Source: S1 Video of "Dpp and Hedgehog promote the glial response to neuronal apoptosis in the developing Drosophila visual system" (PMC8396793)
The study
The authors genetically kill cells in the retinal region of the Drosophila larval eye disc by expressing the proapoptotic gene reaper, and ask what the glial cells of the disc, which do not express the killing gene themselves, do afterwards and which signals are involved.

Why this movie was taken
It is the damaged-disc movie of a pair; the other shows an undamaged control. Genotype: GMR-QF; UAS-GFP Mz97-Gal4; QUAS-rpr. GMR-QF drives reaper in the retinal cells, including photoreceptors; Mz97-Gal4 drives GFP in wrapping glia, a glial type that enwraps photoreceptor axons. The single grey channel is taken to be this GFP; photoreceptors and dying cells are not labelled. Confocal time-lapse of a cultured disc, 15 frames, printed clock 0 to 140 min (about 10 min per frame). Scale bar 50 µm. The orientation of the disc and whether this is a section or a projection are not stated.

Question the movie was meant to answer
What do wrapping glia look like in a damaged eye disc, and do their shape or position change over time?

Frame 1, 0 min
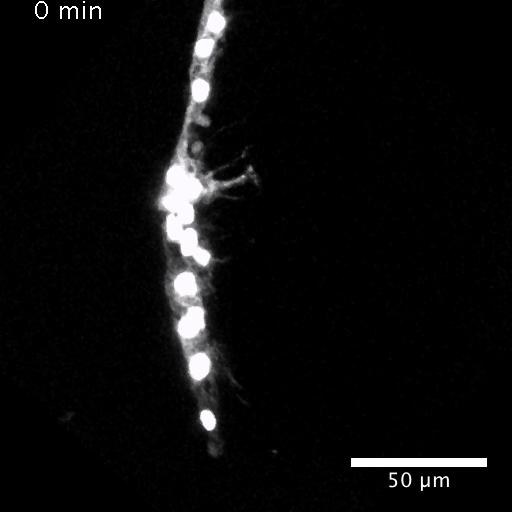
Wrapping glia are the support cells of the fly's developing retina. In normal third-instar discs, glia enter the eye disc from the brain through the optic stalk and settle beneath the photoreceptors; where they meet photoreceptor axons, some differentiate into wrapping glia, which ensheathe those axons on their way to the brain. Here reaper kills retinal cells, photoreceptors among them, but is not driven in the glia, so any glial change should be a response to lost partners, dying neighbours or signals from them.

At the start of filming, which is not necessarily the start of cell death, the wrapping glia form a narrow file, probably their layer seen edge-on. At least 165 µm of it is in view; one end tapers to a free tip and the other runs out of the field. GFP concentrates in rounded bodies roughly 6–10 µm across, likely the nuclear regions, joined by fainter cytoplasm. Some are spaced singly, but near the middle many crowd into a clump too saturated to separate into cells. From this clump, glia send branched processes about 20 µm out to one side, and finer ones leave the file further along. These may reach into the retinal epithelium, toward dying cells or along surviving axons, but neither target is labelled. Whether crowding and outgrowth are damage responses needs the control; whether they are dynamic needs later frames.

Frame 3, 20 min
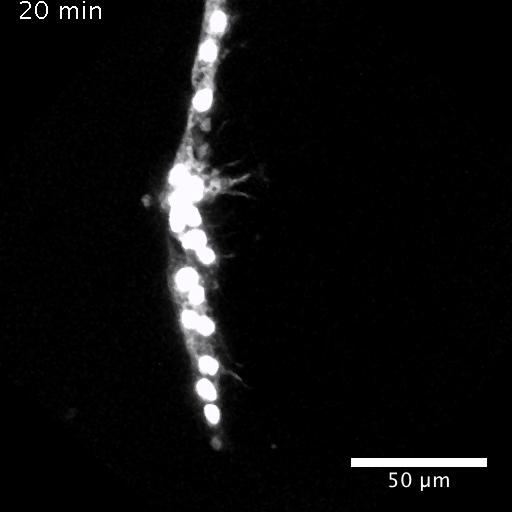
The wrapping glia are shifting their cell bodies and remodelling their processes within minutes, while the file keeps its length. Its free-end stretch already leans 2–3 µm toward the process-bearing side. Near the free end, one large body gives way by 10 min to two smaller ones 8–9 µm apart, which then keep that spacing. A paired mass shows three lobes by 10 min. By 20 min it lies as two side-by-side bodies, and another has appeared next to a neighbour about 9 µm nearer the clump, probably the lobe that left. Overlapping nuclei sliding apart, or moving in from another depth, explain this better than division: wrapping glia do not divide in normal discs (PMC7595039). On the far side of the clump, one body moves about 4 µm toward it.

The clump's thickest process loses its branched end. By 10 min the end piece is no longer visibly joined to the shaft, and by 20 min only faint traces remain where it lay, so it probably thinned or broke off rather than being drawn back whole. A neighbouring fine branch fades too, leaving shorter spikes. On the opposite side, where nothing showed at 0 min, a small spot by 10 min becomes a rounded 3–4 µm structure, still not visibly joined to the clump: perhaps a protrusion tip or a shed fragment. Without the control, none of this motility can be assigned to damage.

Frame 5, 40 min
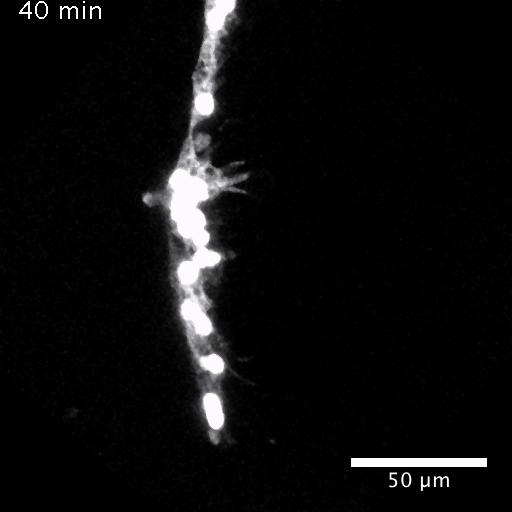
The wrapping glia are regrouping their cell bodies, and these moves come on top of a slower lean of the file: its free-end stretch has shifted 3–5 µm toward the process-bearing side since the start, while the rounded structure beside the clump has hardly moved. On the free-end side of the clump, a smaller body swings past its larger neighbour by 30 min. By 40 min, bodies from this stretch lie closer to the clump or have joined its edge, shifts of several µm in 10 min. That speed fits nuclei being moved within elongated cells, as wrapping-glia nuclei do along axons in normal discs (PMC5042436), or whole cells crawling along each other; saturation prevents certain tracking. Beyond the clump the trend reverses: one body leaves its place and has probably slid about 10 µm away to join others. So not every cell is heading for the clump.

Near the tip, two separate bodies close into one elongated mass about 14 µm long, which favours sliding, overlapping nuclei over division.

The main process keeps its three prongs, now reaching only about 15 µm from the clump, so its retraction has stalled at a shorter length. The rounded structure opposite now sits on a visible stalk, making a protrusion tip likelier than a shed fragment.

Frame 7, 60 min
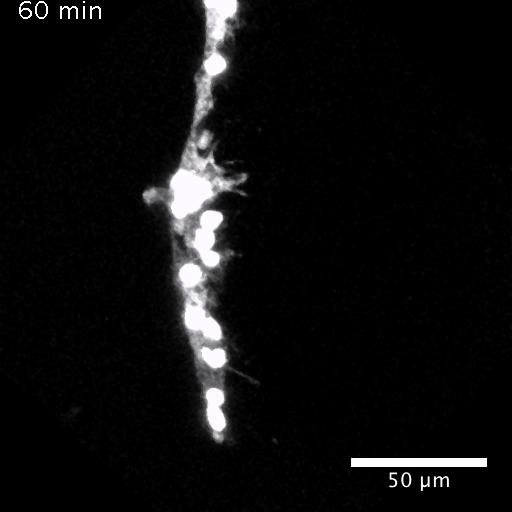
The wrapping glia are splitting their crowded region and sending cell bodies in different directions, so the earlier joining of bodies to the clump was at least partly transient. A notch opens in the long clump by 50 min. By 60 min a compact mass about 17 µm across is separated from a string of three bodies lying toward the process-bearing side. Beyond the clump, what is probably one body slides about 11 µm further away along the cytoplasmic strand in the first 10 min, then only about 4 µm. Such uneven motion fits a nucleus or cell body moved actively along an elongated cell, or a crawling cell, better than tissue drift, since its neighbours do not follow.

At the tip, the elongated mass resolves again into two bodies, further supporting overlapping nuclei.

The main process swaps fine spikes without reaching further, while the opposite protrusion's stalk thickens. Both suggest local cytoskeletal remodelling, with no demonstrated target.

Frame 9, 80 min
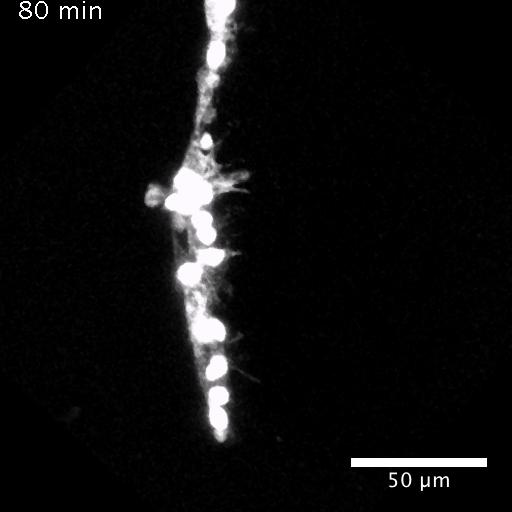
The wrapping glia partly undo the split in their crowded region, so the separation at 60 min was another reversible rearrangement rather than a lasting dispersal. Of the three bodies in the string, two press back against the clump by 80 min, while the third stays apart and stretches sideways, with a spike at its outer end. On the opposite side, a bright lobe pushes from the clump by 70 min to the base of the protrusion, whose tip swells to 7–8 µm. A nucleus or cytoplasm is probably moving that way, though the link to the tip is now less clear.

Beyond the clump, the earlier traveller holds for 10 min, then lengthens and advances about 4 µm, leaving a small dimmer piece behind it. This stop-and-go supports active movement. A body nearer the clump brightens in place, perhaps entering focus or condensing.

Toward the free end, one pair compacts and its neighbour slides about 4 µm tipward. The nearby fine filament persists, so not all processes turn over quickly.

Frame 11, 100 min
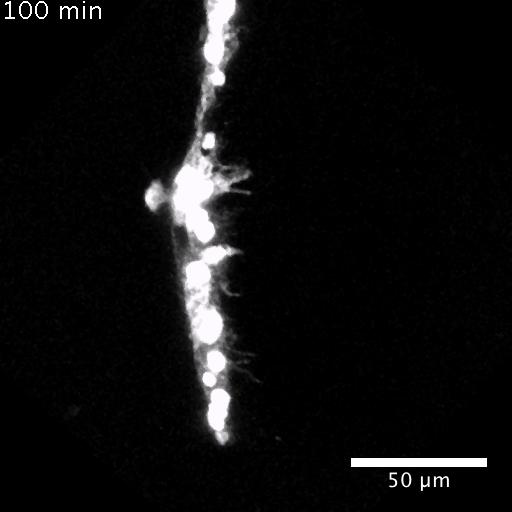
The wrapping glia keep exchanging neighbours inside a stable file, while fine outgrowth becomes more evident on the process-bearing side. Toward the free end, the pair that compacted earlier stays one mass about 12 µm across. The neighbour that slid tipward resolves into two bodies about 7 and 5 µm wide, separated by 100 min. Their unequal size and earlier overlap favour nuclei sliding apart over division. Closer to the tip, two bodies close up between 90 and 100 min, so both behaviours run side by side. The string's inner two bodies sink further into the clump.

The bright lobe at the base of the opposite protrusion withdraws by 90 min, so no cell body visibly passed out through the stalk. The swollen tip stays and lengthens along the file from about 8 to 12 µm, an early sign of spreading.

The outermost string body tapers as its spike thickens at the base, and a hooked filament and extra fine ones appear further along. The hooked filament extends about 3 µm further out during this interval, beyond any earlier outgrowth at that spot though short of the main process, so it is probably exploratory.

Beyond the clump, the dim piece left by the traveller brightens and holds its place, so it is likelier a separate cell body than trailing material.

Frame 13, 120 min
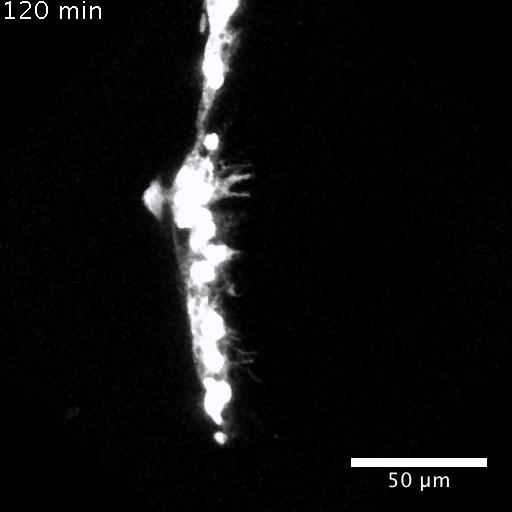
The wrapping glia keep re-sorting their cell bodies, mostly within the last 10 min of this interval. Toward the free end, the unequal pair parts: the larger body merges in outline with its neighbour on the clump side, while the smaller joins the tip mass. This fits independent bodies sliding past each other. The end of the tip mass narrows to a point, and the faint spot at the very tip stands clear of it as a bright body about 3 µm across. At the clump, the outermost string body broadens and is pressed between the clump and the next body, so its separation was also temporary.

Beyond the clump, a large body, probably the earlier traveller, moves about 6 µm back to meet the smaller one it had left. Its reversal argues against sustained migration away.

The opposite protrusion's tip changes from round to angular, spreading along the file to about 15 µm, as an active lamella might. The main process sharpens its spikes without reaching further, and the hooked filament shrinks to a tuft. Dark, rounded gaps of about 2 µm show in nearby cytoplasm, as similar ones have from the start; they could be vacuoles, engulfed material or unlabelled axons, so they do not mark a new event.

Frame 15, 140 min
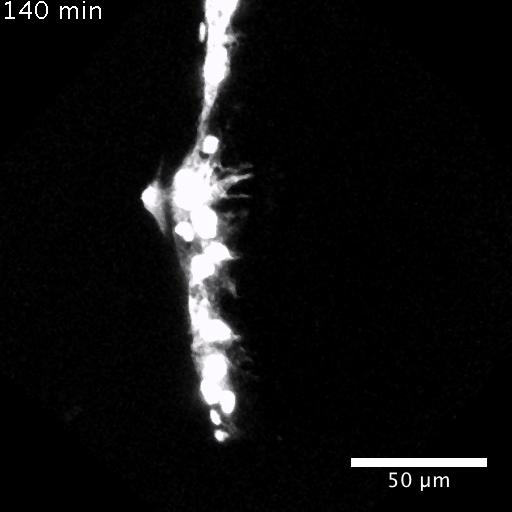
The wrapping glia keep re-sorting within the file, and their most sustained outgrowth is now on the side opposite the main process. There the angular protrusion spreads along the file from about 15 to 21 and then 29 µm, drawing out thin points both ways around a compact bright centre. This steady extension favours active spreading, probably over an unlabelled surface parallel to the file, although its faint ends may be partly revealed by rising GFP. The centre may hold a nucleus, but no cell body visibly crossed.

A body of 6–7 µm separates from the clump on that side. The tip mass opens into two bodies and a small elongated piece, pinched from its narrowed end, which could be a fragment or a cell partly in focus; the bright spot at the very tip stays put. A neighbouring body leaves its clump-side partner and slides about 3 µm to meet them, while that partner draws into a pointed shape toward the process-bearing side.

The three prongs persist at about 14 µm, while the finer tuft fades through retraction or defocus. Over 140 min, the glia change shape and neighbours and the file leans several µm toward the process-bearing side, without clear migration along its length; attributing any of this to damage needs the control.

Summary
Wrapping glia normally ensheathe photoreceptor axons. Here reaper is driven in retinal cells but not in the glia, so the glia face dying partners. From 0 to 140 min they stay in a narrow file, at least 165 µm of it in view, probably a layer seen edge-on, around a crowded clump. Within it, cell bodies or nuclei usually shift only 1–2 µm per 10 min, with occasional slides of several µm and up to about 11 µm, and repeatedly join and separate: the clump splits by 60 min, partly closes by 80 min and changes again later. One probable traveller moves away from the clump at 40–80 min, then reverses by 120 min. No division was identified, in line with wrapping glia not dividing in normal discs (PMC7595039).

The main process loses its branched end by 20 min. Its reach falls from about 21 to 14–15 µm by 40 min and stays near there while spikes are replaced. On the opposite side, a spot first seen at 10 min becomes a stalked, swollen tip, lengthens along the file from about 90 min and spreads to about 29 µm, faint ends included, by 140 min. Targets and guiding signals are not visible.

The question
The movie answers this partly. The wrapping glia appear as a file with a crowded clump, side processes and closely packed rounded bodies. They do change shape, most clearly in the opposite protrusion (40, 100 and 140 min), and their bodies change position locally (compare 0, 40, 80 and 140 min). Both arms of the file also lean 3–5 µm toward the process-bearing side, which could be glial displacement or tissue bending. Saturation prevents cell counts and certain tracking.

In the companion movie of an undamaged disc, the glia converge in two fibrous bundles on a bright end about 35–40 µm to one side, probably where their membranes enter the optic stalk. The damaged disc lacks these bundles; its glia lie almost flat, with a short protrusion in about the same position. Bodies also crowd, join and part in the control, at nearly the same typical pace (median about 1.2 µm per 10 min in both), and nuclei of normal wrapping glia move along axons in culture (PMC5042436). So motility and crowding alone are not evidence of damage. The lost convergence and prominent prongs are the better candidates, but this is one disc of each kind, and dying cells are unlabelled.

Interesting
1. The opposite protrusion changes from a stalked knob to a spreading sheet. Its place suggests the optic-stalk side, where the control's bundles end, so it may be glial membrane extending toward the stalk. I am confident of the shape change, less of the identity, and not of the cause. In the control, the bright stalk-side end also grows. Labelling F-actin, axons and glial nuclei in 3D would show what it contacts and whether a nucleus enters.

2. A dim body beside the clump at 0 min brightens from about 40 min and is saturated by 70–80 min; the tip spot brightens more slowly. These could be cells raising Mz97-driven GFP, as existing glia do when they become wrapping glia in cultured normal discs (PMC5042436), or focus changes. Overall GFP rises by about 35–40% in both this disc and the control, so general brightening is not a damage response. Nuclear markers, photoconversion and full z-stacks would separate these.

3. Rounded dark gaps, present from the start, and small bright pieces near the tip at 130–140 min could mean engulfment, vacuoles, enclosed axons or glial fragmentation. Similar gaps occur in the control, so they are weak evidence of engulfment. Photoreceptor and lysosome markers, caspase staining and knockdown of the engulfment receptor Draper in glia would test this.

